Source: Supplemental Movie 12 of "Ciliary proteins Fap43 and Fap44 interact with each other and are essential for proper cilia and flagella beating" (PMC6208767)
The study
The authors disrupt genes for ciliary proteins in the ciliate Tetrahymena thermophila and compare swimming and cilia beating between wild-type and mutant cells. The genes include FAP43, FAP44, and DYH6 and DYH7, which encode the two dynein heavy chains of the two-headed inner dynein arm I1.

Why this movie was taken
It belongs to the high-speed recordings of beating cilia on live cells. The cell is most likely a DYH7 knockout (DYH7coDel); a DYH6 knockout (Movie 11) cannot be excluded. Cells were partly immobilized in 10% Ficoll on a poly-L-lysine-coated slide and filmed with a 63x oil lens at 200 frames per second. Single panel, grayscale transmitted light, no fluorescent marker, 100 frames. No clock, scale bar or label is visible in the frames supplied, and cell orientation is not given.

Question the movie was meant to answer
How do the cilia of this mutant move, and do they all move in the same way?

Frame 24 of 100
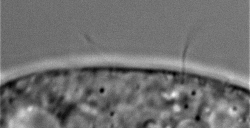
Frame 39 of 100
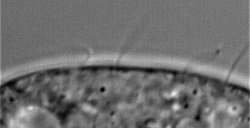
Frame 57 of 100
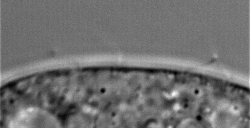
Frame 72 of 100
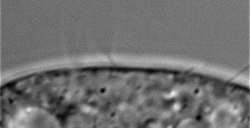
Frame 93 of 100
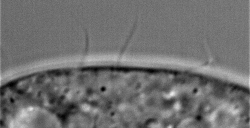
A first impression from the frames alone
The fast and slow neighbours may be locked near 2:1 rather than simply unsynchronized. The notes treat these two cilia as independent. In the frames, the slow cilium leans back over its neighbour's low return on every second return (about frames 15-20, 54-57 and 91-97). On the alternate returns (about 32-40 and 71-77) it is low on the far side and rising. Both cilia stand nearly parallel and upright around frames 43-46 and 83-85. The fast cilium takes about 19-20 frames per beat and the slow one about 35-40. The kymograph at the cell edge also shows a rising dark trace near frames 30 and 67, about two fast beats apart. Inference: the low return of the fast cilium could obstruct or entrain the slow one so that it completes one beat for two. Chance is possible, because only about two slow cycles are covered and the relative phase wanders by roughly a quarter of a fast beat.

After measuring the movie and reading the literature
Two neighbouring cilia near 2:1, locking not shown
On one slow-swimming mutant cell, a cilium beats on average about twice as often as its neighbour, but the ratio rises from about 1.6 to 2.2 in half a second, so this one pair gives no positive sign that one cilium paces the other, and the clip is too short to exclude weak pacing.

Cilia on a healthy Tetrahymena cell beat in step. On this mutant cell, probably lacking an I1 inner-arm dynein heavy chain, the first reader noticed that one cilium seemed to beat twice for each beat of its neighbour, and asked whether the fast one paces the slow one by getting in its way.

The choreography is real, in this one pair. Registered frames and angle tracks show the slow cilium overlapping the fast one's low return near frames 14-20, 54-58 and 92-98, and lying on its far side on the two returns between. Mean periods are about 19-20 and 37-38 frames.

Locking is not shown, and the test that would settle it, a recording of several seconds, cannot be made here. The fast cilium speeds up (21.4 to 17.8 frames) while the slow one slows (33.9 to 40.1), so fast beats per slow beat rise from 1.63 through 1.86 to about 2.2, in 36 of 36 threshold choices on the same tracks. That speaks against tight locking. It does not exclude loose locking: in simulations with 8% timing jitter such a drift is equally rare with and without coupling. The limited phase spread mildly favours coupling, yet 38-39% of unrelated pairs with ratios between 1.5 and 2.5 do as well.

Obstruction finds no support either. The fast cilium's far-side time is 8.6, 9.1 and 9.6 frames with the slow cilium overhead and 9.0 and 8.5 without it. The slow cilium lengthens both halves of its cycle. It starts its own return within about four frames of the fast one's lift-off in three of three cases, which fits a release, but once it starts slightly before, and the intervals do not follow each other. The conspicuous light/dark spot also appears when the slow cilium is elsewhere, so it does not mark contact. Depth was not measured.

A third cilium on this cell has a period near 28 frames, so rates are scattered and other near-simple ratios turn up. Four comparable movies gave no second 2:1 pair, a weak negative because of crowding.

The paper says cilia of these mutants do not all beat alike, without pairwise timing in the passages read. The nearest result opened is a Tetrahymena CFAP91 mutant whose neighbouring cilia beat differently and collide, at 4-16 Hz. Flagellar locking and slipping are well studied near 1:1.

Inference: ordinary loss of coordination, with drifting rates that pass near 2:1. Cause and mechanism remain untested.

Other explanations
1. Noisy 2:1 entrainment by contact or flow, about 10%. For: mean ratio near 2; alternate overlap 5 of 5; phase range more common in coupled than uncoupled simulations (0.53-0.98 against 0.38-0.39); S's release lies within about 4 frames of F's lift-off in 3 of 3. Against: F and S change rate in opposite directions; release precedes lift-off by about 0.5 frame in 1 of 3 at the 0 degree threshold (21.8, 59.0, 99.2 vs 18.4, 59.5, 96.6); release intervals (37.2, 40.2) do not follow lift-off intervals (41.1, 37.1); F's far-side time unchanged.
2. Intermittent contact or drag without locking, about 14%. For: overlap in projection; colliding neighbours reported in a Tetrahymena CFAP91 knockout. Against: no measurable change in F on overlap returns (3 vs 2, low power). The light/dark spot at F's bend or tip also occurs at 36-39 and 74-78 with S away, so it is no contact mark. S bright and F partly dark at crossing suggests different focal depths but does not prove it.
3. Tracking or camera artefact, about 1%: frames, kymographs and tracks agree.

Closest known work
Nearest: PMC9776847 (opened in passages), Tetrahymena CFAP91 knockout: neighbouring cilia beat differently, lose metachrony and collide, affecting waveform and frequency; 4-16 Hz against about 42 Hz in wild type. Same: organism, slow heterogeneous neighbours (here about 5-10 Hz), crossing cilia. Differs: gene, and no 2:1 ratio in the passages read. Left as new: only the average near-2:1 ratio in one pair, which is not shown to mean coupling.
PMC3973360 (opened in passages): Chlamydomonas; defines n:m phase locking and slips; about 30-40% intrinsic frequency difference. Differs: passages treat near-1:1 locking.
PMC4113993 (opened in passages): Volvox flagella lock despite intrinsic differences up to about 10%, and drift or slip when coupling is weak. Differs: 1:1.
PMC6208767 (source, opened): heterogeneity only.
PMC9940908 and PMC10556628 appeared in searches and were not opened. One search for n:m or 2:1 locking returned no report of 2:1 ciliary locking by title and opening.

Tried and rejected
Using the drift as a refutation of all locking: rejected after simulation, since it is about equally rare under weak coupling and none at 8% jitter. Posture autocorrelation: S peaked at 39 frames, F at 19 and 39; too noisy. Tracking of leftmost cilium A failed, so the apparent near-1:1 A-B pair was not used as a positive control; there is no measured positive control for locking in real data. Bright/dark spot as a contact mark: also on non-overlap returns. Inner-radius polar maps were dominated by halo jitter. First edge lines for MOESM20 and MOESM32 were wrong and redrawn.

